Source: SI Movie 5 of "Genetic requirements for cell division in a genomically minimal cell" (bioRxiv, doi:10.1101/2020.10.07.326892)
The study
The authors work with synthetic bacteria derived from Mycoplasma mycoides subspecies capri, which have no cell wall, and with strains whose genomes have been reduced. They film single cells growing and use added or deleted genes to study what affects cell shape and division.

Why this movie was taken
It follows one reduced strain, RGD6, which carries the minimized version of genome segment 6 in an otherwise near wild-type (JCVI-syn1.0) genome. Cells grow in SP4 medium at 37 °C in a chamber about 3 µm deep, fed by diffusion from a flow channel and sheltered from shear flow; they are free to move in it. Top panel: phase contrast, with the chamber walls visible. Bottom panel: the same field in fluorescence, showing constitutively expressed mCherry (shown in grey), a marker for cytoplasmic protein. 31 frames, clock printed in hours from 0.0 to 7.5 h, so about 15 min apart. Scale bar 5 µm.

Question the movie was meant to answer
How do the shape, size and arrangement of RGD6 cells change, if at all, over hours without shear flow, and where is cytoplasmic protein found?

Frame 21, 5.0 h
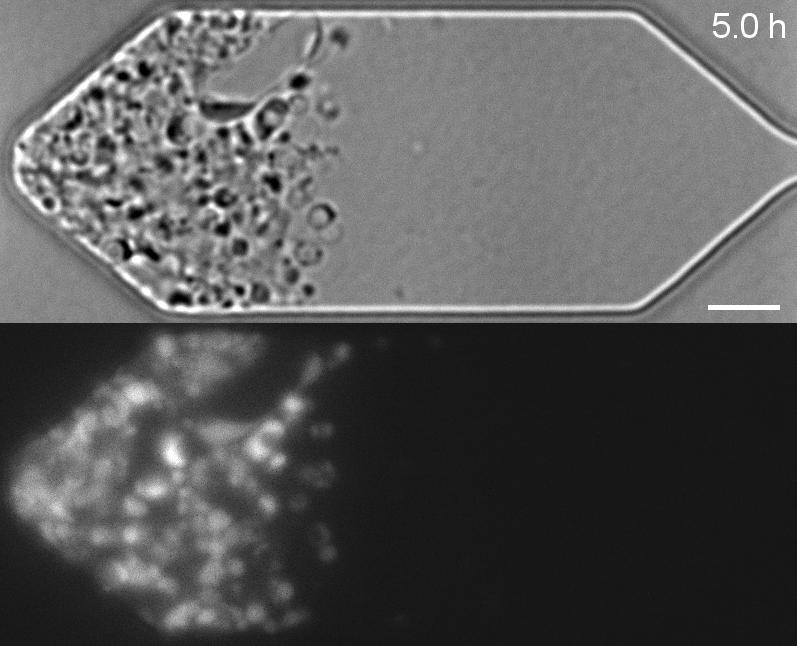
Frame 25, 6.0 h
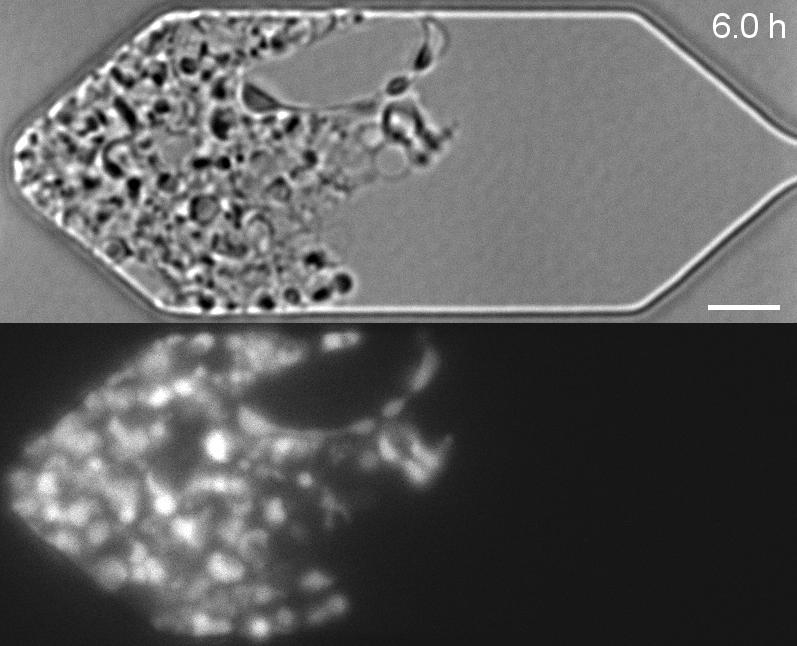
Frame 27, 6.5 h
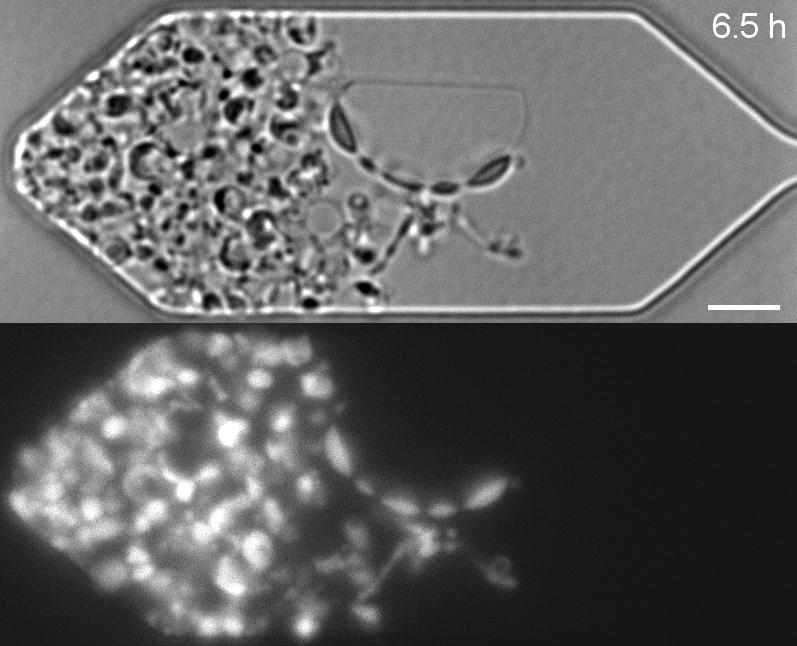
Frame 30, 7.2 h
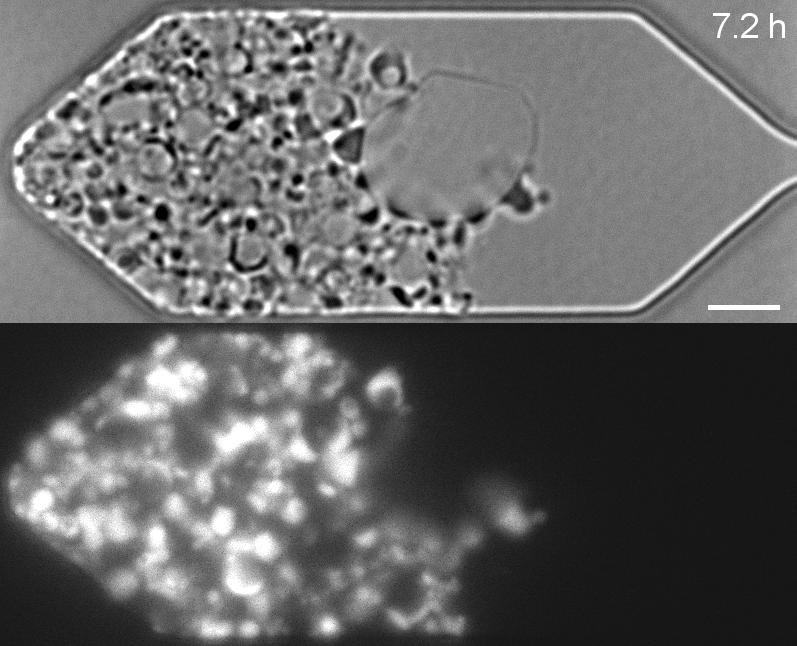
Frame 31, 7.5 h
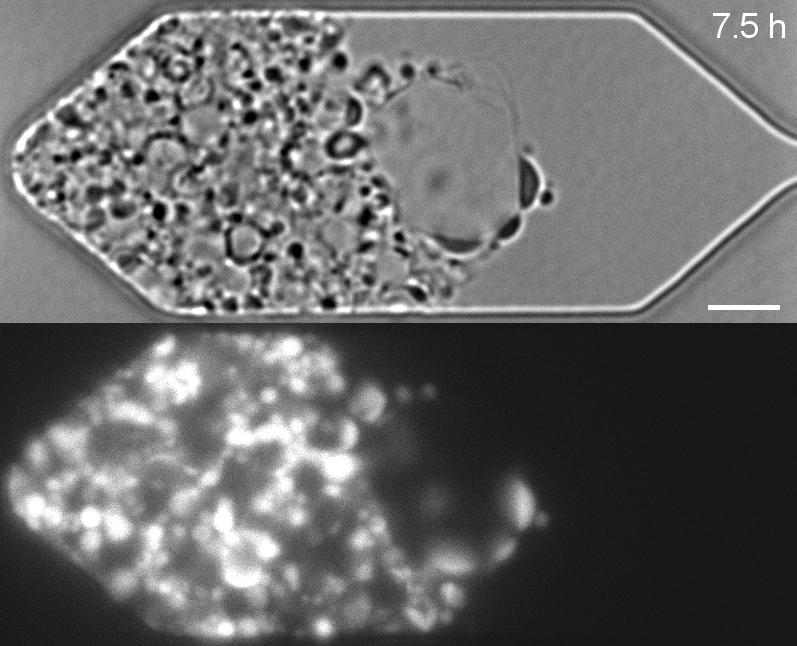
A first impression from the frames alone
The sac keeps a straight, cytoplasm-free side with sharp corners for most of an hour after leaving the wall. Seen: at 6.2 h the giant sac has moved off the side wall, yet its far-side membrane is a nearly straight line ending in sharp corners. It stays almost straight at 6.5, 6.8 and 7.0 h while several µm from the wall, rounds at the corners by 7.2 h, and only at 7.5 h is the outline close to round. The pocket-bearing side is smoothly curved throughout. Established: a free, tense fluid membrane around a uniform-pressure lumen should take a constant-curvature outline quickly, far faster than 15 min intervals. Inference: this side is either pinned (stuck to floor or ceiling, or held at its corners by tethers or beads), or it is slack, folded or mechanically different, for example two membranes zippered into a stiffer or protein-rich sheet that remembers the wall. The notes mention the faint membrane but do not explain its flatness.

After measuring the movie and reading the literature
One membrane sac's straight side, later rounding
In one movie, one giant cytoplasm-free membrane sac made by a genome-reduced mycoplasma had a ruler-straight, sharp-cornered side for four frames and then rounded; a slack, partly tethered bag is the likeliest but untested cause.

No test of cause is possible with this material: there is no z-section, membrane dye, volume or seconds-scale imaging of the sac. What follows concerns one sac in one of six movies.

RGD6 is a wall-less bacterium with one minimized genome segment. Here it makes a membrane sac about 10 µm across that lacks mCherry, with cytoplasm in pockets along one side. The first reader noticed that the opposite side is straight with sharp corners after the sac moves into open medium.

The shape is real. Ridge tracing shows an 8-11 µm line in 4 of 4 frames (26-29), with sagitta at most 1% of its length. The bare end of the same sac curves with a radius near 4 µm in the 3 of 4 frames with a usable trace. The corner radius is 0.5-0.7 µm in frames 27-28 and wider by frame 30. The chamber does not drift, and the line moves and tilts.

Three details need correcting. The side was not moulded against the wall: in frames 22-25 it sloped 13-19 degrees across packed cells. The last outline is rounder but doubled and creased. Fig 4E labels frames 7, 19 and 31 as 0, 6 and 12 h, twice the movie's clock, so the flat side lasted 0.75 or 1.5 h.

The reader assumed a tense membrane, which is not shown. From frame 27 to 31 perimeter stays near 33.5 µm while projected area rises from 71 to 86 µm2. A slack bag filling would do this, but so would thinning at constant volume, and rounding at fixed perimeter always gains area. Before frame 27 the perimeter was itself growing. Deflated lipid vesicles do have flat faces and curved rims at near-zero pressure (PMC12550850). Slackness still does not explain a straight side beside a curved bare end; pull at the corners may, but the right corner shows a bead only in frame 26. I put slack plus tethering at about 50%.

Permanent sticking is rejected, because the line moved 2.3 µm between frames 26 and 27; brief sticking in frames 27-29 is a serious rival. A stiff sheet or hidden neighbour lacks positive support but is not excluded.

None of five other movies shows such a sac. The paper does not discuss the flat side, though Fig S2C shows a bare RGD6 sac with straight stretches and corners. This is probably ordinary vesicle mechanics in an unusual bacterium, of modest interest.

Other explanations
1. Side or corner points stuck to floor or roof (about 22%). For: line and right corner stay almost in place in frames 27-29 while the rest enlarges. Against: between frames 26 and 27 the line moved 2.3 µm off the wall and the corner about 5 µm along the chamber; surfaces are described as typically passivated. Brief local sticking is not excluded; no test possible.
2. Stiff, zippered or protein-rich sheet (about 10%). For: straightness, sharp corners, straight side next to a curved bare end. Against: line width steady at 4.5 px and contrast 15-18 grey levels in frames 26-30, no added mCherry, which does not rule out unlabelled protein or a second bilayer; side shortens as the sac rounds.
3. Shared wall with a nearly invisible compartment at equal pressure (about 10%). For: doubled outlines in frames 28, 29 and 31. Against: no outline seen between line and side wall in contrast-stretched frames 26-29.
4. Optical or chamber artefact, including projection of misaligned rims (about 8%). For: doubled edges. Against: line moves, tilts and is continuous with the sac; no drift.

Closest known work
Nearest: PMC12550850 (opened): deflated, weakly adhered giant lipid vesicles with flat regions and curved rims at near-zero pressure. Same: flatness without stiffening. Differs: synthetic, osmotically deflated, flat on a substrate. Left as new: only the occurrence, in one bacterial sac, of a straight free side outline next to a curved bare end; whether the same physics applies is untested.
PMC11549477 (opened): JCVI-Syn3A with enlarged cells and low-density internal vesicles on minimal lipid diets. Same: lucent vesicles in a related organism. Differs: electron microscopy, up to about 1.5 µm, no flat side in the passages read.
PMC5123018 (opened): Listeria L-forms with internal and external vesicles joined by strands. Differs: no flat-sided sac in the passages read.
PMC8706551 (abstract only): theory of adhered vesicle shapes.

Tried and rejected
- Memory of flat wall contact: no support, because the flank sloped across packed cells before release.
- Chamber drift, repeated frames: none found.
- Continuous pinning through frames 26-30: rejected by the frame 26-27 move; brief pinning kept.
- Cytoplasm-filled filament along the edge: no mCherry ridge.
- Circle fits to 2 small round vesicles as a control failed.
- Ridge traces in frames 22 and 25 failed (rms 2.7-3.5 px), so straightness before frame 26 is not claimed.
- Not run: straight-edge noise floor, blinded outlines, measured edge fluctuations of the Movie 3 tube, thermal analysis of the main sac (frames too far apart).
- Search on faceted or gel-phase vesicles gave no relevant paper.

